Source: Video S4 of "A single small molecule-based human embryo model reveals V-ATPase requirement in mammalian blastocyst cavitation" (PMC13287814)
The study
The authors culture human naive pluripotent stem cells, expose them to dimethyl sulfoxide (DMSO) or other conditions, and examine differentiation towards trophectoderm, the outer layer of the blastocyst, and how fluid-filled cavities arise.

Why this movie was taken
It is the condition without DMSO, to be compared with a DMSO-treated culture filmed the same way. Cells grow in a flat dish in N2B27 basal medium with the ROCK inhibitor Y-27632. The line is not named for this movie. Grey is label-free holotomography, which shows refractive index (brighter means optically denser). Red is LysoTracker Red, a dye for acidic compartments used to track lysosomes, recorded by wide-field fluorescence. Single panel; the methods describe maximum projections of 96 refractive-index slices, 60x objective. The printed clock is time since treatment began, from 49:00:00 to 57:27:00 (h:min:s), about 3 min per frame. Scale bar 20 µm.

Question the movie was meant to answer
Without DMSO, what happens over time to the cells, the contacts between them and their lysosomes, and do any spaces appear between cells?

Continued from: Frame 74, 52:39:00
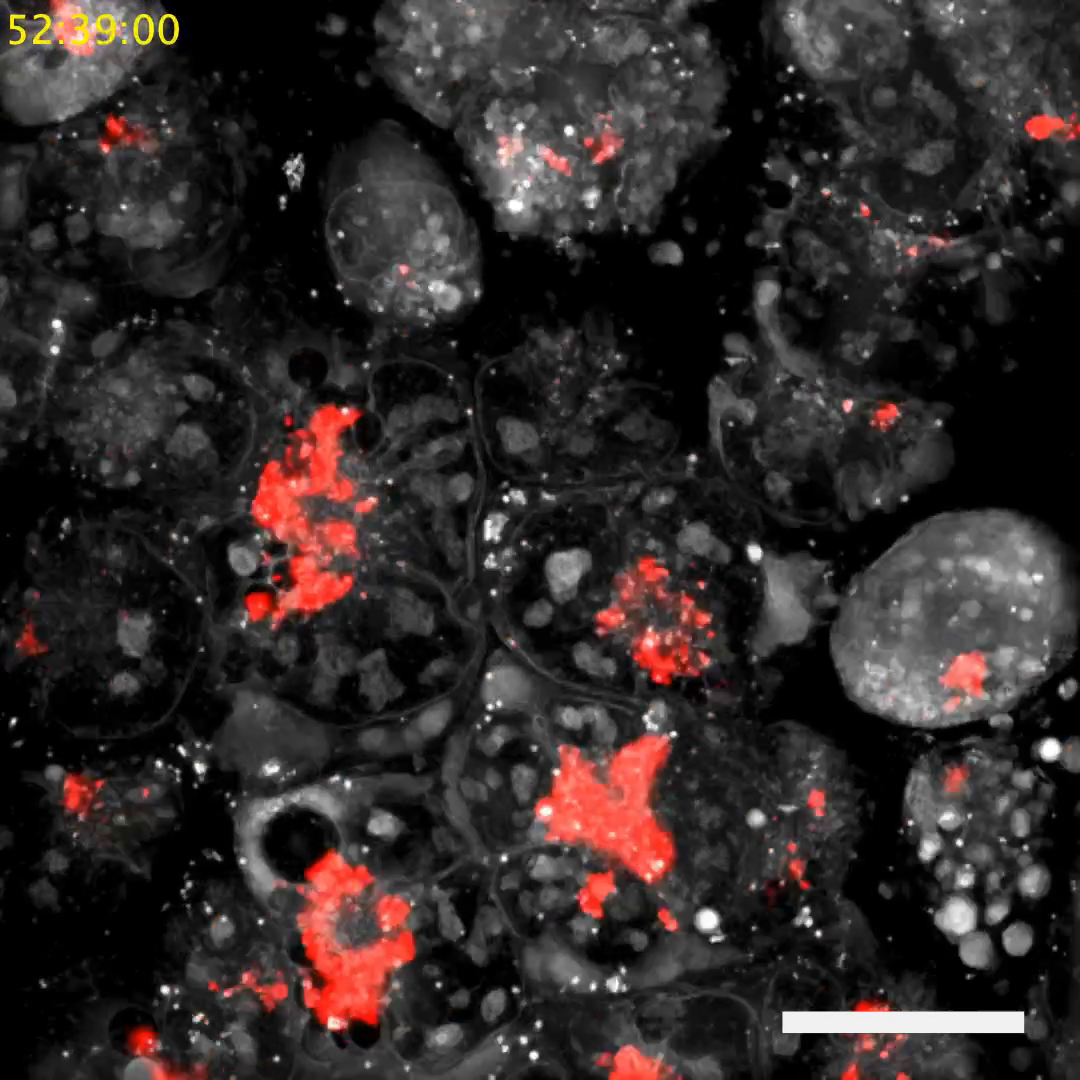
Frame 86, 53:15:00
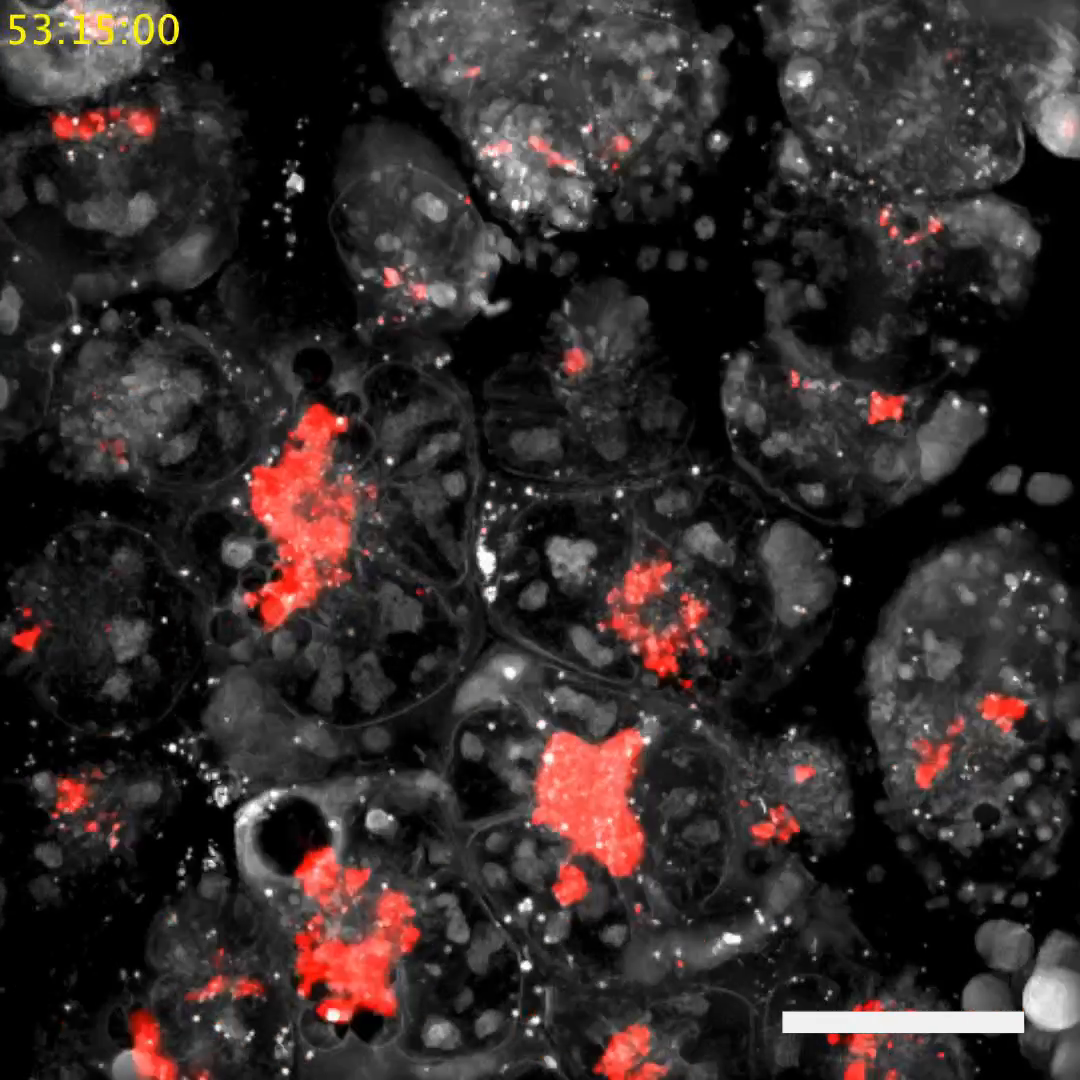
The two free daughters probably rejoin. They are still apart at 52:51, but by 52:57 the cleft narrows to a broad neck, with the lower acidic cluster beside it. By 53:15 one smooth outline, nearly 30 µm long, holds two LysoTracker-positive clusters, and a small vacuole like the lower daughter's lies in its lower half. Furrow regression through an unsealed midbody bridge would fit, since lasting closure needs RhoA-ROCK activity; it would yield a binucleate cell. Overlap in projection or engulfment of the lower daughter remain possible without a membrane marker.

The dense globules shrink and scatter as the cells join, consistent with bleb retraction, though some may have been shed. The merged cell becomes less dense as it spreads, and nucleolus-like bodies reappear in its upper half, suggesting mitotic exit. The third daughter stays separate from it and rebuilds its nucleus: a smooth nuclear outline with nucleoli appears beside the large lysosome mass from about 52:51, with granular cytoplasm and acidic spots toward the free side.

Larger dense spheres, up to about 6 µm wide and probably remnants of dead cells, reach the field's edge below the merged cell by 53:15. Beside the ring-shaped lysosome cluster, the smooth, organelle-poor lobe present since 49:00 rounds up. The large vacuole persists, and no sealed lumen forms.

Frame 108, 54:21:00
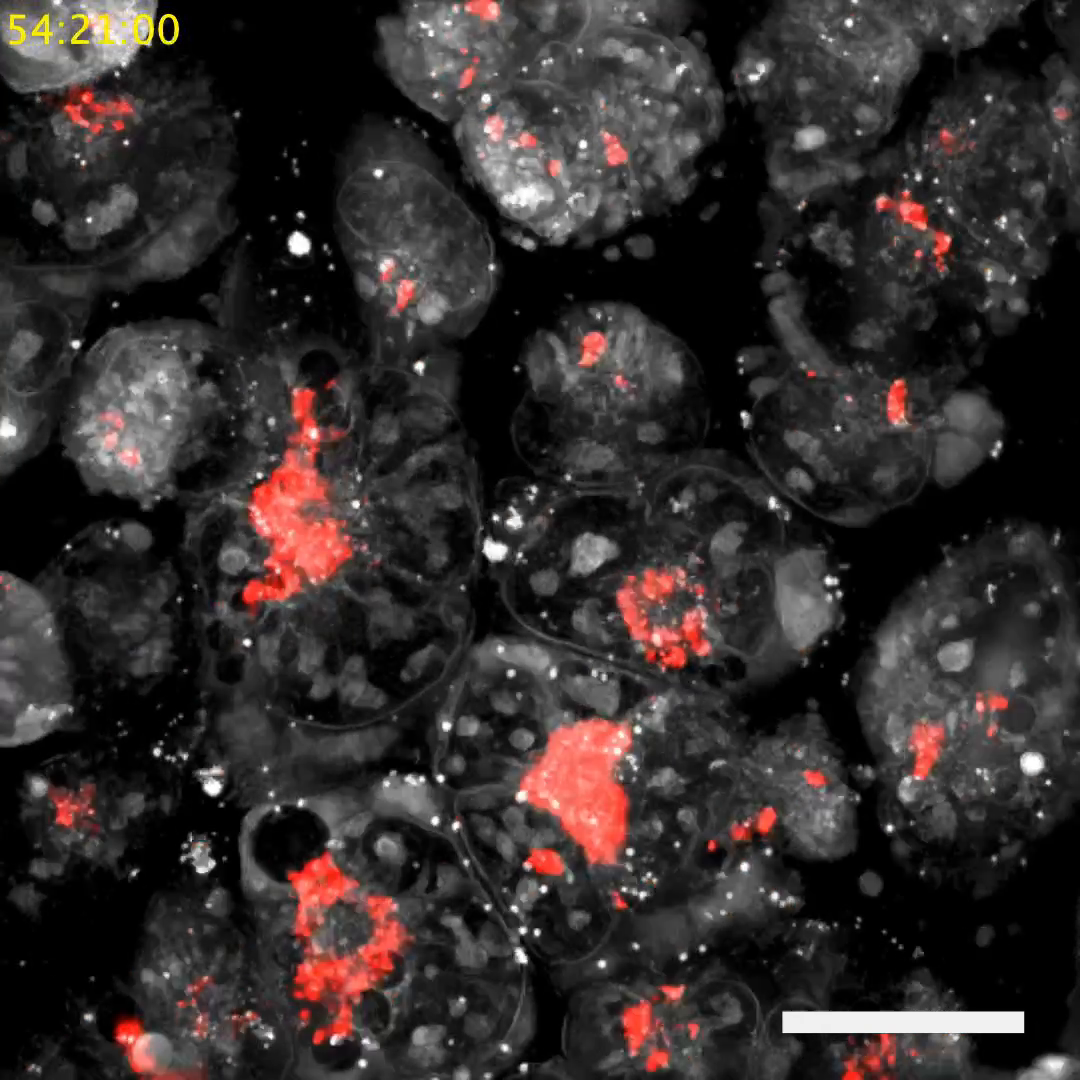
The merged cell has stayed whole for another hour, which favours furrow regression over two daughters briefly overlapping, although without a membrane marker that remains an inference. It has no new cleft, and its upper half holds a distinct nucleolus-like body, as expected after mitotic exit. The two LysoTracker-positive clusters stay apart, perhaps each held by its own centrosome, and the upper one is smaller by 54:21.

Two more cells divide. In the upper right, a large cell with parallel fibre-like striations, probably its spindle, at 53:24 has a dense mass on each side of a clear zone at 53:30 and is two rounded cells by 53:36; these flatten and turn granular by about 54:09. At the left edge, a cell's nucleoli are gone by 53:39; it rounds and densifies from 53:48, and two cells lie in its place at 54:21. Proliferation therefore continues while contacts loosen: by 54:21 dark gaps surround many cells that touched at 49:00.

The organelle-poor lobe beside the lysosome ring reshapes without retracting. It has lasted more than five hours, far longer than an ordinary bleb, so it is probably a stable lobe of peripheral cytoplasm.

The large vacuole persists, though its dense rim has faded, and spaces between cells remain open clefts rather than sealed lumens.

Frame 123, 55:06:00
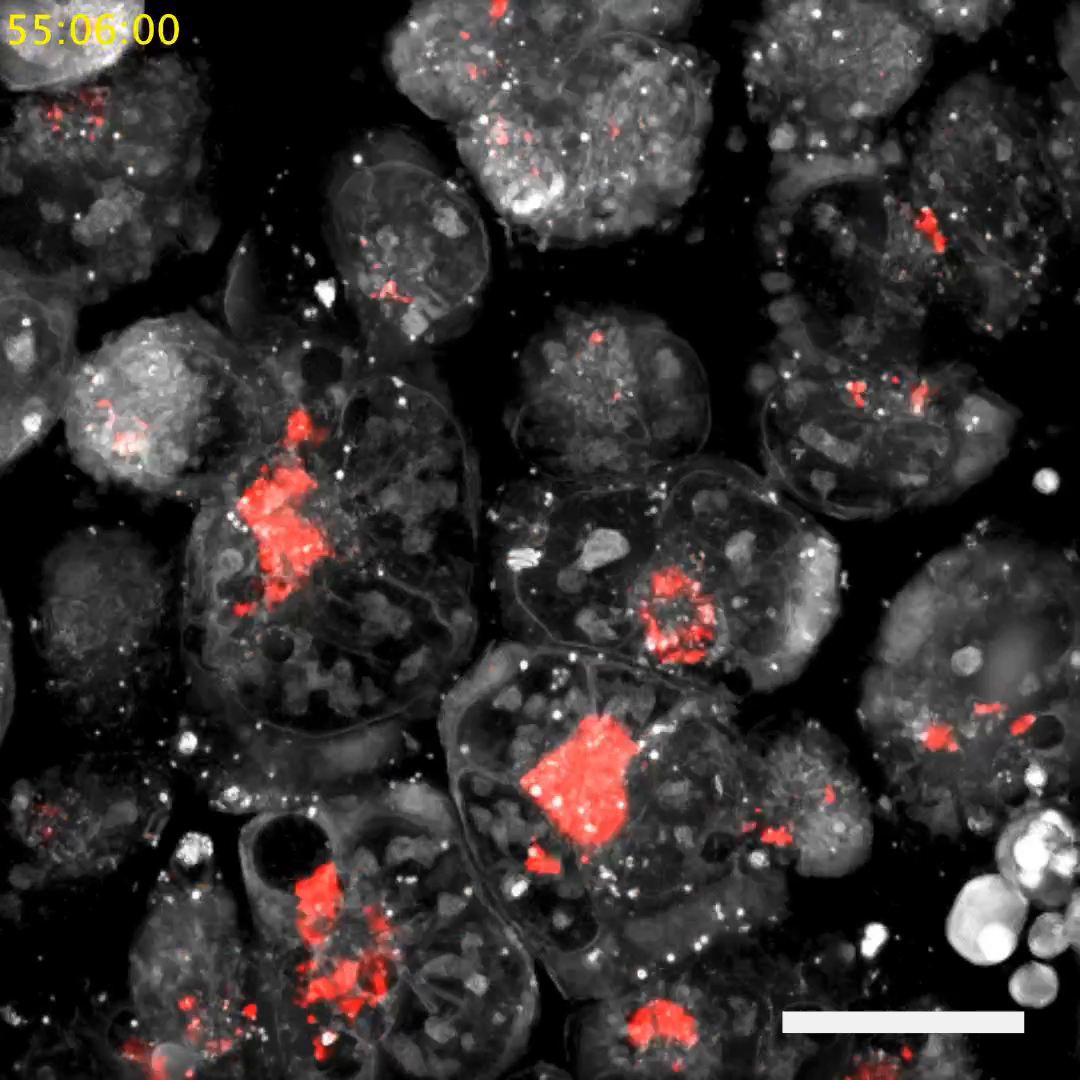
The cell beside the lysosome ring draws its organelle-poor lobe against its own body. The smooth, block-shaped lobe at 54:36 becomes a crescent by 54:51, lying between a probable nuclear outline and a rounded cell edge, and turns partly granular by 55:06. Rounding of the cell, with the nucleus pressing peripheral cytoplasm against the membrane, would explain this; residual cortical myosin could pull the edge in.

The merged cell stays undivided, again fitting furrow regression, and a vacuole-like space about 3 µm wide becomes clearer beside its upper acidic cluster. Lysosomes remain grouped in the largest cells, but the lower-left ring breaks into separate clumps. LysoTracker-positive area is falling in the large masses as well as the small clusters, and over the whole field it is about 30% below its 49:00 value. Fewer or less acidic lysosomes could explain this, but so could bleaching or dye loss.

More dense, smooth globules, up to about 8 µm wide and without LysoTracker signal, drift in from beyond the field and collect below the merged cell. They are probably remnants of cells that died elsewhere. The 6 µm vacuole persists, and no sealed lumen forms.

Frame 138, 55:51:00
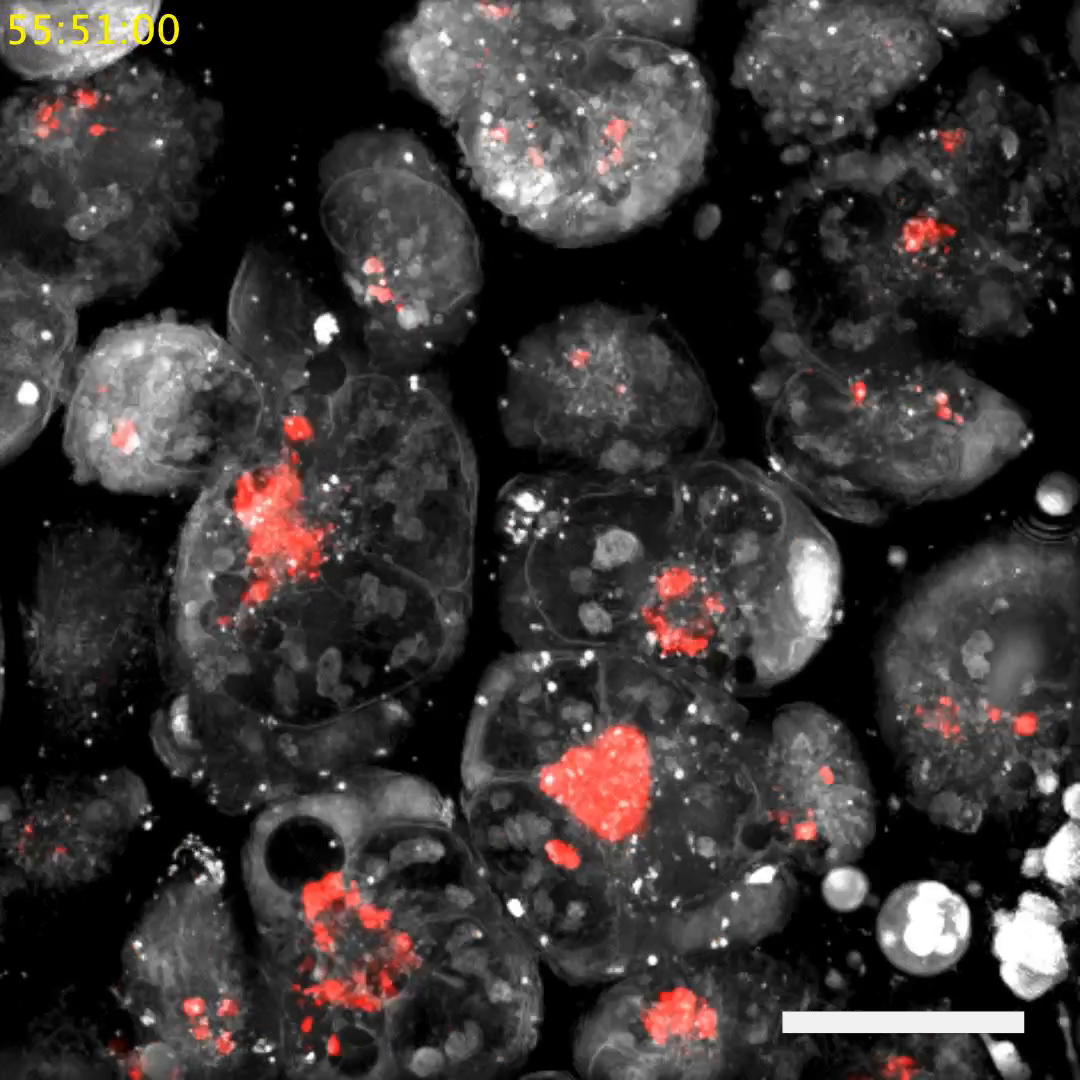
The cell with the central lysosome ring is concentrating dense cytoplasm at its outer edge. Its peripheral crescent brightens in steps from 55:21 and becomes a compact, lens-shaped body by 55:51. Cytoplasm trapped between nucleus and cortex, perhaps losing water or filling with dense stores, would fit. The lysosome ring beside it persists.

The lower-left cell regathers its LysoTracker-positive clumps around a granular core, so their earlier separation was reversible rearrangement. In the merged cell, one cluster loosens into scattered spots while another becomes more compact; the cell remains undivided.

The smooth, organelle-poor lobe at the upper end of the large left cell, already faintly visible at 54:21, becomes denser and more sharply bounded. It is probably a protrusion of peripheral cytoplasm or a bleb, although an underlying neighbour could produce it.

Dead-cell remnants keep arriving and shifting; one, about 8 µm wide, contains dense masses inside a paler sphere. The large vacuole again has a clear rim but barely changes size. Clefts between cells remain open, without a sealed lumen.

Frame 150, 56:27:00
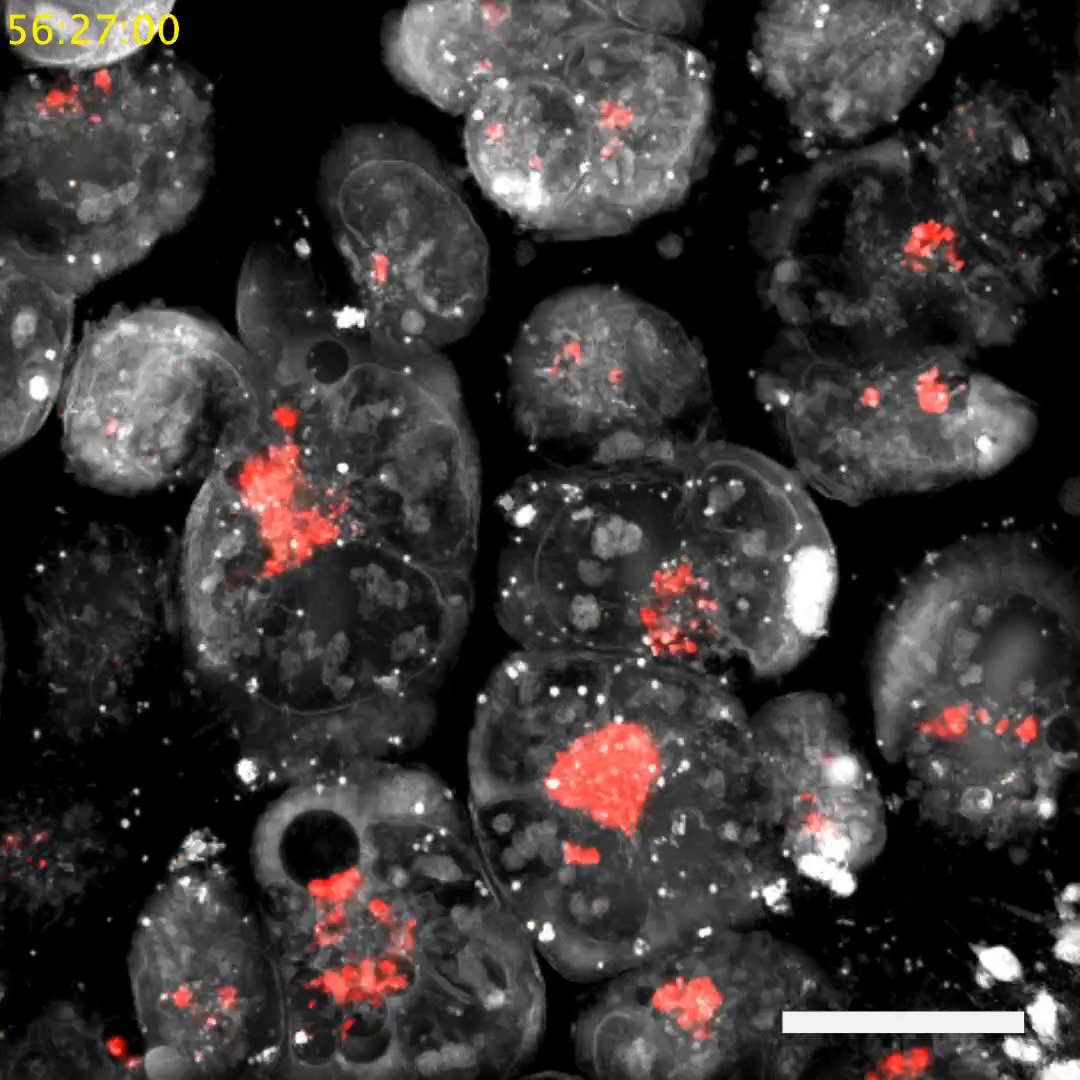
Cell remnants lying outside the living sheet are breaking down. The 8 µm sphere with dense masses stays intact through 56:18, but its pale envelope is gone by 56:21, leaving a bare, lobed clump. Membrane rupture with loss of the dilute contents, as in secondary necrosis, fits this abrupt change. By 56:24 the clump, and then a smaller globule, lie over the granular free side of the third daughter beside the large lysosome mass. Engulfment is possible, but the projection cannot separate it from sticking or overlap, and neither body carries obvious LysoTracker signal, so acidified phagosomes are not shown.

In the cell with the central lysosome ring, the peripheral lens condenses further into a uniformly dense body, while the ring loosens into separate spots. The merged cell regathers its scattered acidic cluster and remains undivided.

Above the large left cell, smooth cytoplasm now clearly encircles a low-index space about 3.5 µm wide, favouring a vacuole. The larger vacuole barely changes, and the spaces between cells remain open clefts without a sealed lumen.

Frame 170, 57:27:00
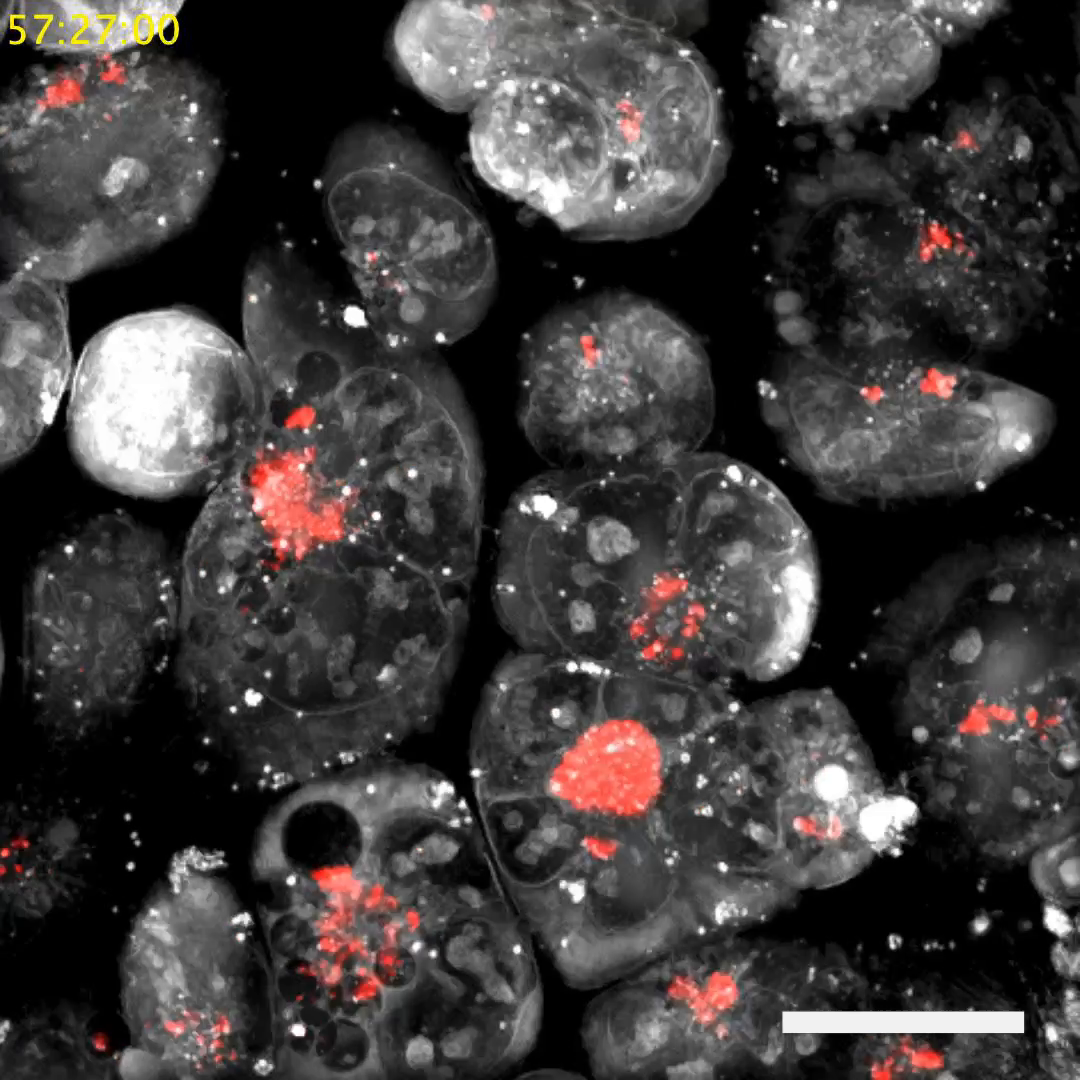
The round cell against the upper left flank of the large left cell gains optical density late, slightly by 56:57 and strongly by 57:18-57:27. It keeps its 16 µm width, and its LysoTracker spots fade before the steepest rise. Mitotic rounding, which thickens a cell, would fit, but no chromosome plate is clear, and a curved outline, perhaps nuclear, still bounds its low-index side; early death remains possible.

The lens in the central ring cell spreads partly back into a thinner, longer crescent from 57:06 while staying dense, so its condensation was at least partly reversible. The dead-cell clump slides to the outer edge of the third daughter and protrudes by 57:06, favouring surface sticking over engulfment; the globule stays put, still without an acidic rim.

In the lower-left cell, low-index vacuoles multiply among loosening lysosomes, probably by swelling of endolysosomal compartments; vacuoles carrying LAMP-1 but excluding LysoTracker form in other mammalian cells after prolonged hypotonic stress (PMC11599563). The 6 µm vacuole is stable. LysoTracker-positive area across the field is now about half its 49:00 value, with bleaching or dye loss unexcluded. After 8.5 hours without DMSO, cells rearrange and form vacuoles, but I see only open clefts between them, no sealed lumen.

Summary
Without DMSO, these naive pluripotent cells keep dividing and remodelling, but their sheet loosens instead of sealing. At 49:00 neighbours press together along thin borders; gaps widen from about 52:00, surround many cells by 54:21, and by 57:27 the cells are compact, optically denser islands with only some contacts left.

Two divisions finish by 49:27, and two more follow near 53:30 and 54:20. A fifth is abnormal. A cell that was probably binucleate forms a Y-shaped plate from 50:45, waits more than an hour, and divides into three between 51:57 and 52:06. Two of its daughters probably rejoin between 52:57 and 53:15, and the product stays undivided; the third rebuilds its nucleus against the sheet. ROCK inhibition, which weakens the actomyosin that stabilizes cleavage, is a plausible cause.

LysoTracker-positive compartments stay clustered in the largest cells, often around granular cores, probably held there by microtubule transport. Their labelled area falls by about half, which could be biological or bleaching. One 6 µm vacuole persists throughout, and smaller ones multiply in the same lower-left cell by 57:27. Dead-cell remnants arrive from about 53:15, and one ruptures at 56:21.

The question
Partly answered. In this field, cells separate, and the broad spaces between them are open and irregular; none forms a rounded, sealed cavity. Narrow, slit-like clefts, about 1 µm wide or less, open along some borders by 49:27; a lower one persists to about 51:57 and is nearly closed by 52:21. Whether any of these is a sealed microlumen cannot be told. The larger rounded low-index spaces seem to lie inside cells, best shown by the cytoplasm around the 6 µm vacuole at 52:39 and 57:27. Lysosomes rearrange but remain mostly clustered, with no visible gathering along contacts.

In the paired DMSO movie over the same hours, cells stay contiguous, low-index pockets line their borders, and spaces several micrometres wide open between cells from about 52:00 and persist, some with LysoTracker signal inside. That contrast fits a DMSO effect, but it is one field each. LysoTracker signal jumps abruptly in that film, so dye levels cannot be compared.

The projection could hide a small lumen, and without a junction marker lost adhesion cannot be told from cell retraction.

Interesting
1. The cells with the largest lysosome masses appear multinucleated from the first frame, with nuclear outlines flanking one cluster. Failed cytokinesis could produce this and pool centrosomes and lysosomes. The movie suggests a cycle: a probably binucleate cell divides in three, then two products fuse back. ROCK inhibition causes cytokinesis failure, then multipolar spindles, in BRCA2-deficient cells (PMC10185344). I am confident of the three-way division, fairly confident of several nuclei, less of their origin. Track membrane, DNA and centrosome reporters with and without Y-27632.

2. Vacuoles lacking LysoTracker multiply beside lysosomes in the lower-left cell by 57:27. Dye covers half of the 6 µm vacuole at 49:00 and recedes by 49:54, as a dye-filled body nearby gives way to a dark one. They could be swollen endolysosomes that lost acidity, or macropinosomes. I am confident they appear, unsure of their identity. Test with dextran uptake, LAMP1 and a ratiometric pH probe.

3. A round cell at the left densifies by 57:18-57:27 without narrowing, after its LysoTracker spots fade. Mitosis and early death both remain possible; my confidence in either is low. Film longer with DNA and caspase reporters.

